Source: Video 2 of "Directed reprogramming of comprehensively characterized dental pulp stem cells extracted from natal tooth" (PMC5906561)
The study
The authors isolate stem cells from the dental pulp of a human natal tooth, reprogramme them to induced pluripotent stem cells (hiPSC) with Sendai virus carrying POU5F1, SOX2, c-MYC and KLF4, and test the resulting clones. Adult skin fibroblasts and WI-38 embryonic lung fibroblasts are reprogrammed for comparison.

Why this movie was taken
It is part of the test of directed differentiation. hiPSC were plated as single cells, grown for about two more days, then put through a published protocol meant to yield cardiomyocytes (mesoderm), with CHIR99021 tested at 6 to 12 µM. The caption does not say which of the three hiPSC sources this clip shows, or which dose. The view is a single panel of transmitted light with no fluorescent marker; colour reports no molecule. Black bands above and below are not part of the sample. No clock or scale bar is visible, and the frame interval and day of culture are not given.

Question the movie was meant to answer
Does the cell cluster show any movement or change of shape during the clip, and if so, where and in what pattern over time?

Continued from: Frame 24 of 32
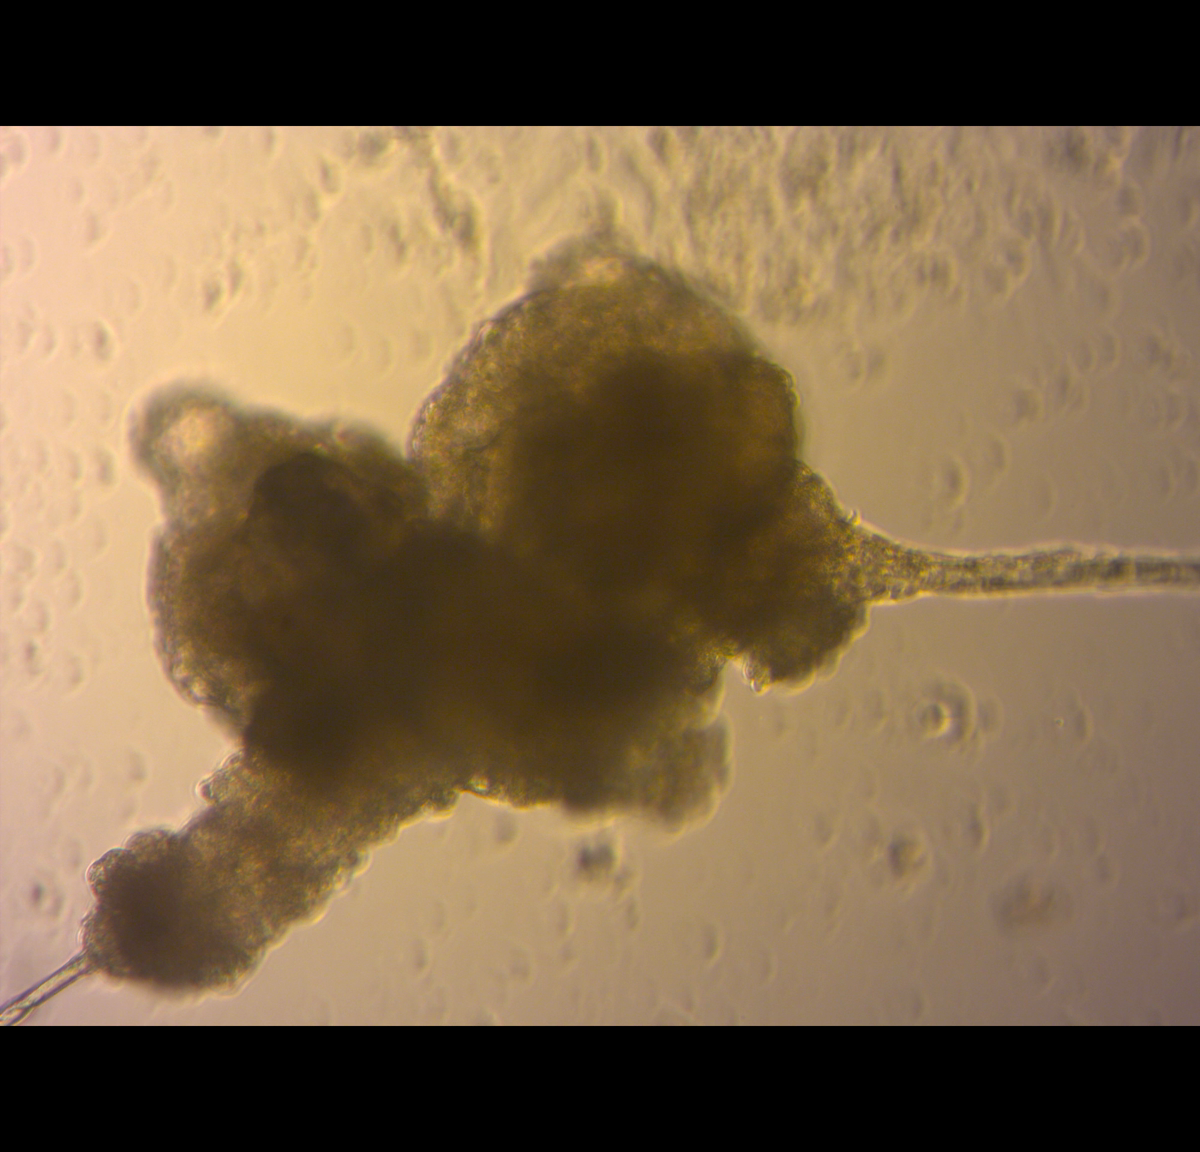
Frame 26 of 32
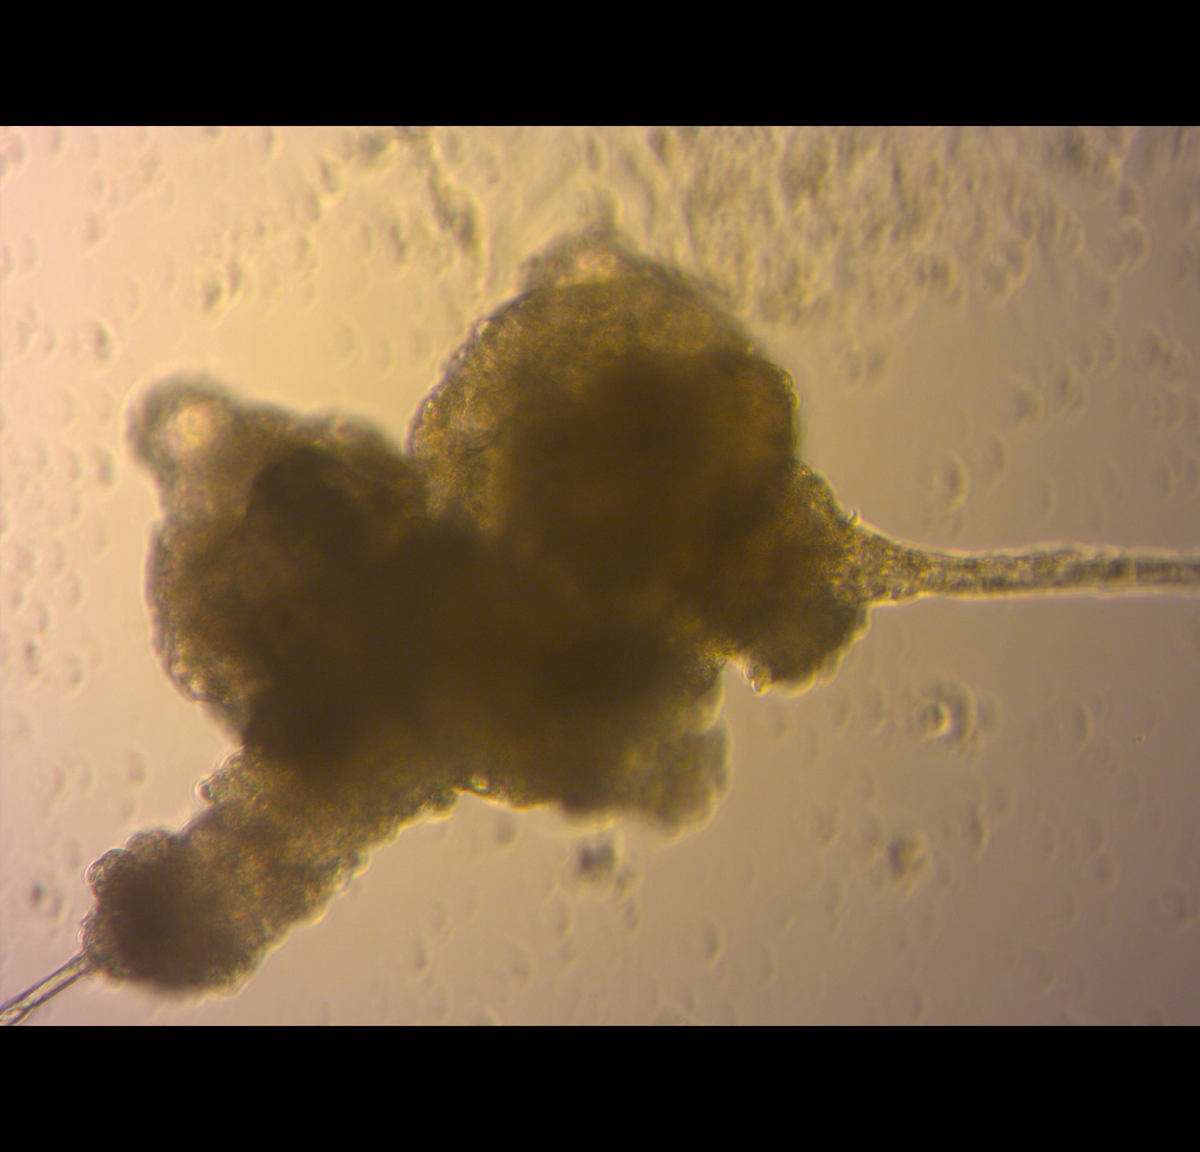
The aggregate finishes relaxing from the frame 23 contraction, and the lift anticipated for the vesicle-bearing lobe now follows. The lobe rises by frame 25 and a little further by frame 26, carrying its pale vesicle and the dense patch behind it. The crown of the large lobe completes its return from the cord side and rises, the lower lobe drops back, and the notch above the cord stays open. Frames 23 to 26 therefore show bulge, flank recoil, then delayed recovery of the neighbouring lobe, which supports reading frames 9 and 20 as the falling side of beats whose peaks were missed.

The flank of the large lobe released within one step, but this tail is slower. Probably the contractile cells let go quickly and soft, passive tissue then creeps back viscoelastically. The loose clump drifts out of view toward the cord side, opposite to the crown's return, so flow is an unlikely cause.

This beat stayed visible for at least two frames, so contractions of this length are unlikely to be missed altogether. No bulge appears at frame 26, as expected if the interval is now longer than three frames.

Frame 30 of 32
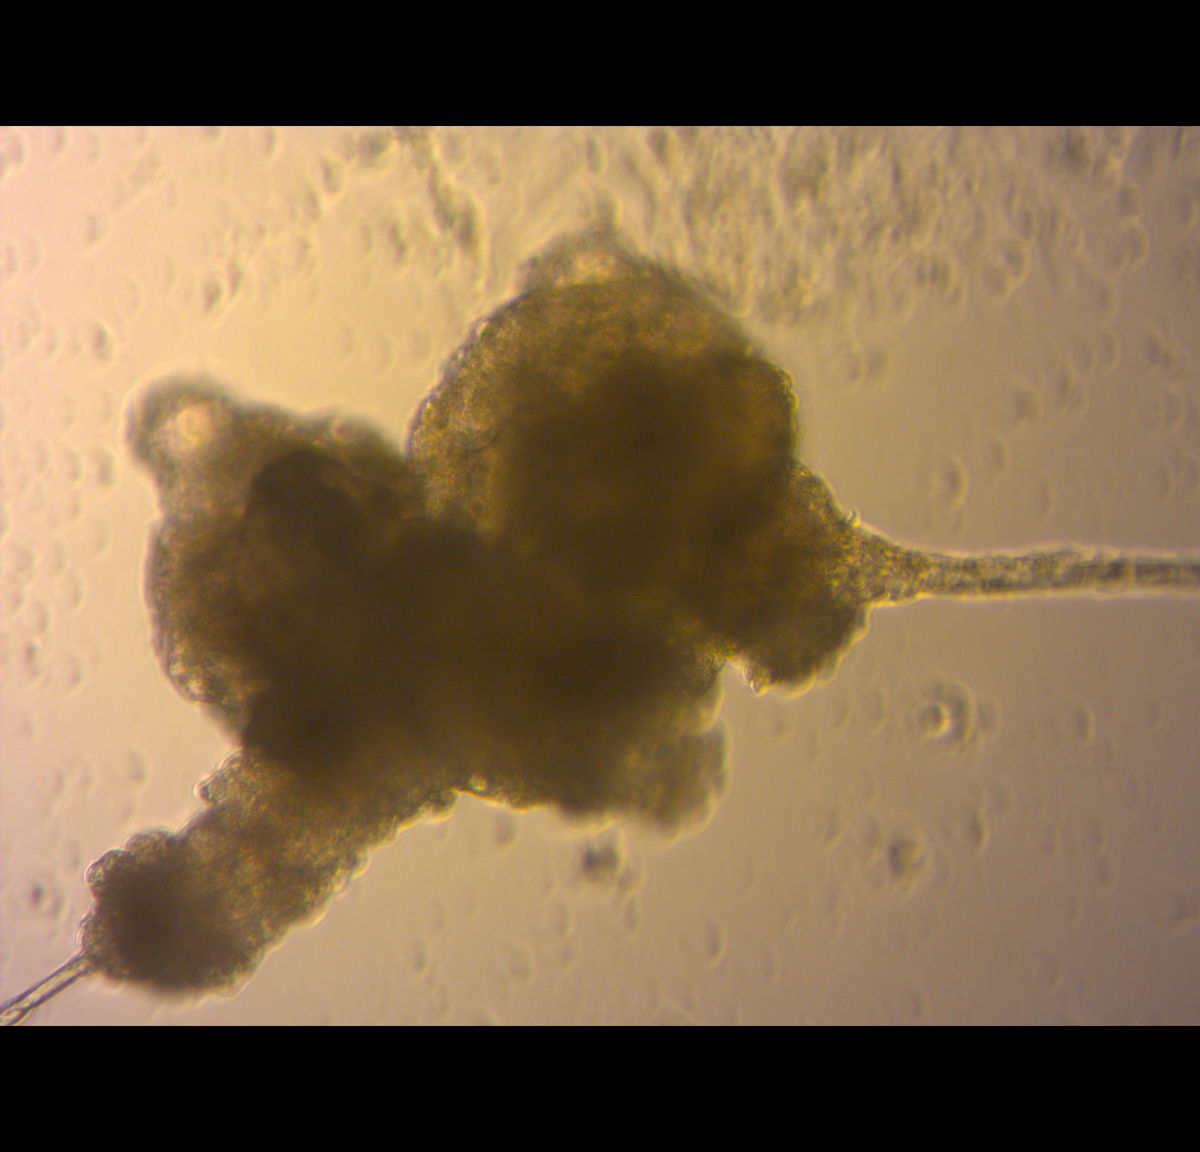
The aggregate produces no sampled bulge from frame 26 to frame 30, but it makes one small movement. At frames 27 and 28 the lobes, cord root and far arm shift together away from the cord side by less than a hundredth of the large lobe's width, then partly return by frame 30. The large lobe keeps its notch and crown position and the vesicle-bearing lobe does not sink. A similar whole-tissue shift accompanied frame 20, so this could be a very weak contraction; a passive sway of the suspended tissue would look the same.

Since each beat from frame 2 to frame 23 followed the last by three to five frames, another full contraction was due about frame 27. Its absence suggests a pause or a sharp loss of strength after a nearly regular run. In other cultures, cardiomyocytes derived from human pluripotent cells beat at variable intervals (PMC6773847), and unstable pacemaking or failed conduction from a pacemaking patch could both silence the large lobe here. A full beat hidden between frames is less likely, because the frame 23 contraction stayed visible for more than one frame.

The return to a nearly unchanged resting shape again indicates elastic, reversible deformation and not lasting remodelling.

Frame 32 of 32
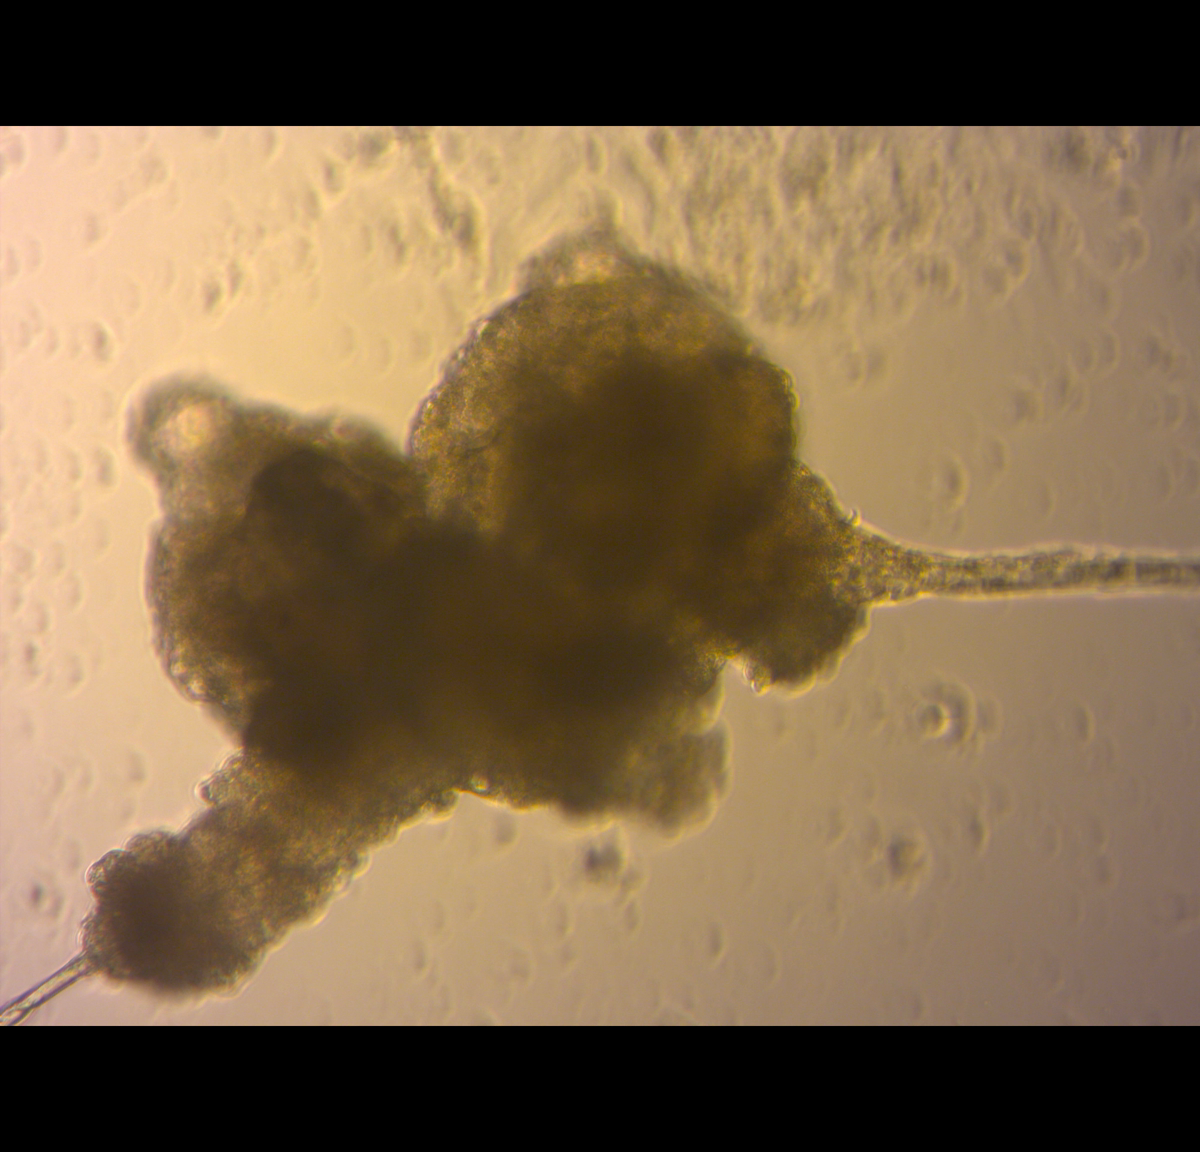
The aggregate ends the clip at rest. Through frames 31 and 32 the large lobe keeps its notch, crown and dense core in place, and the cord and far arm complete their small return. The contractile cells have therefore produced no sampled bulge since frame 23, by far the longest gap of the clip. They have probably paused or weakened, as unstable pacemaking would allow, although brief beats between frames cannot be fully excluded.

Over the whole clip, the tissue does move: bulges at frames 2, 12, 15 and 23, with partial excursions at 9 and 20 and a small one at 5 to 6. At the clear bulges the large lobe's crown swings toward the cord and the lower lobe rises toward the core; the vesicle-bearing lobe sinks with them or a frame later, and the anchors move little. Repeated, fast, reversible deformation fits spontaneous beating by coupled cardiomyocyte-like cells. Their identity would need markers such as cardiac troponin, and their rhythm would need calcium or voltage recording at finer time resolution.

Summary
The hiPSC-derived cells form a thick, lobed aggregate held between a multicellular cord and a thin strand, and something within it repeatedly generates force. In other cultures, cardiomyocytes made after GSK3 inhibition fire spontaneous action potentials, calcium release shortens their sarcomeres, and gap junctions spread the beat. Such cells probably act here, though no marker identifies them.

From its notched resting shape in frame 1, the large lobe swings toward the cord and bulges at frames 2, 12, 15 and 23, and each time its notch has reopened by the next frame. The lower lobe rises with it, and the vesicle-bearing lobe sinks, so tissue converges on the dense core. Frames 9 and 20 show partial excursions, probably the falling side of beats whose peaks were missed, because they resemble frames 16 and 24, one frame after a bulge. A small jolt and dip at frames 5 to 6 may be a weak beat. After frame 23 no bulge is sampled through frame 32, only a slight whole-tissue shift at frames 27 and 28. The overall shape is nearly the same at the end, so the deformation is largely elastic and not remodelling. Real times are unknown.

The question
Yes, the cluster moves and changes shape, and the movie shows this clearly. Motion centres on the large lobe: its crown swings sideways toward the cord by up to about a twentieth of the lobe's width and its flank bulges outward (frames 2, 12, 15, 23), then both reverse (3, 13, 16, 24). The vesicle-bearing lobe sinks by less than half that amount, at frames 2, 9, 12, 15–16, 20 and 24, and the lower lobe rises at frames 2, 9, 12, 15 and 23–24. The cord and far arm move only slightly. The settled debris shows no jumps, only slow drift.

The pattern over time is answered partly. From frame 2 to frame 23 excursions recur every three to five frames, nearly regularly once their phase is considered, followed by the longest quiet spell. Some last two or more frames, so beats that long are unlikely to be missed altogether, but sampling is too coarse to measure rhythm. The motion supports spontaneous beating but does not prove cardiomyocyte identity.

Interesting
1. The vesicle-bearing lobe moves later than the large lobe: at frame 23 it has not yet sunk, and at frames 16 and 24 it is still low after the bulge has receded. This could reflect passive viscoelastic recoil or delayed conduction of excitation. The lag is fairly certain in two beats, but its cause is a guess. High-speed imaging of calcium and motion together would show whether this lobe has its own transient.

2. A nearly regular run of excursions ends after frame 23. A pause in pacemaking, failed conduction or a loss of strength could cause this, and confidence is low because only one such pause is seen. Cardiomyocytes derived from human pluripotent cells beat at variable intervals in other cultures, and ivabradine alters that variability (PMC6773847). Voltage or calcium recording over minutes, with and without ivabradine, would test pacemaking.

3. Large deformation stays in the lobes while the tethers move little. The contractile cells may form a local patch in the dense core within passive, perhaps non-cardiac tissue, or the stiff tethers may simply resist motion. The localisation of movement is fairly certain, the composition is not. Cardiac troponin T staining of sections would map the patch, and cutting the cord would test its mechanical role.

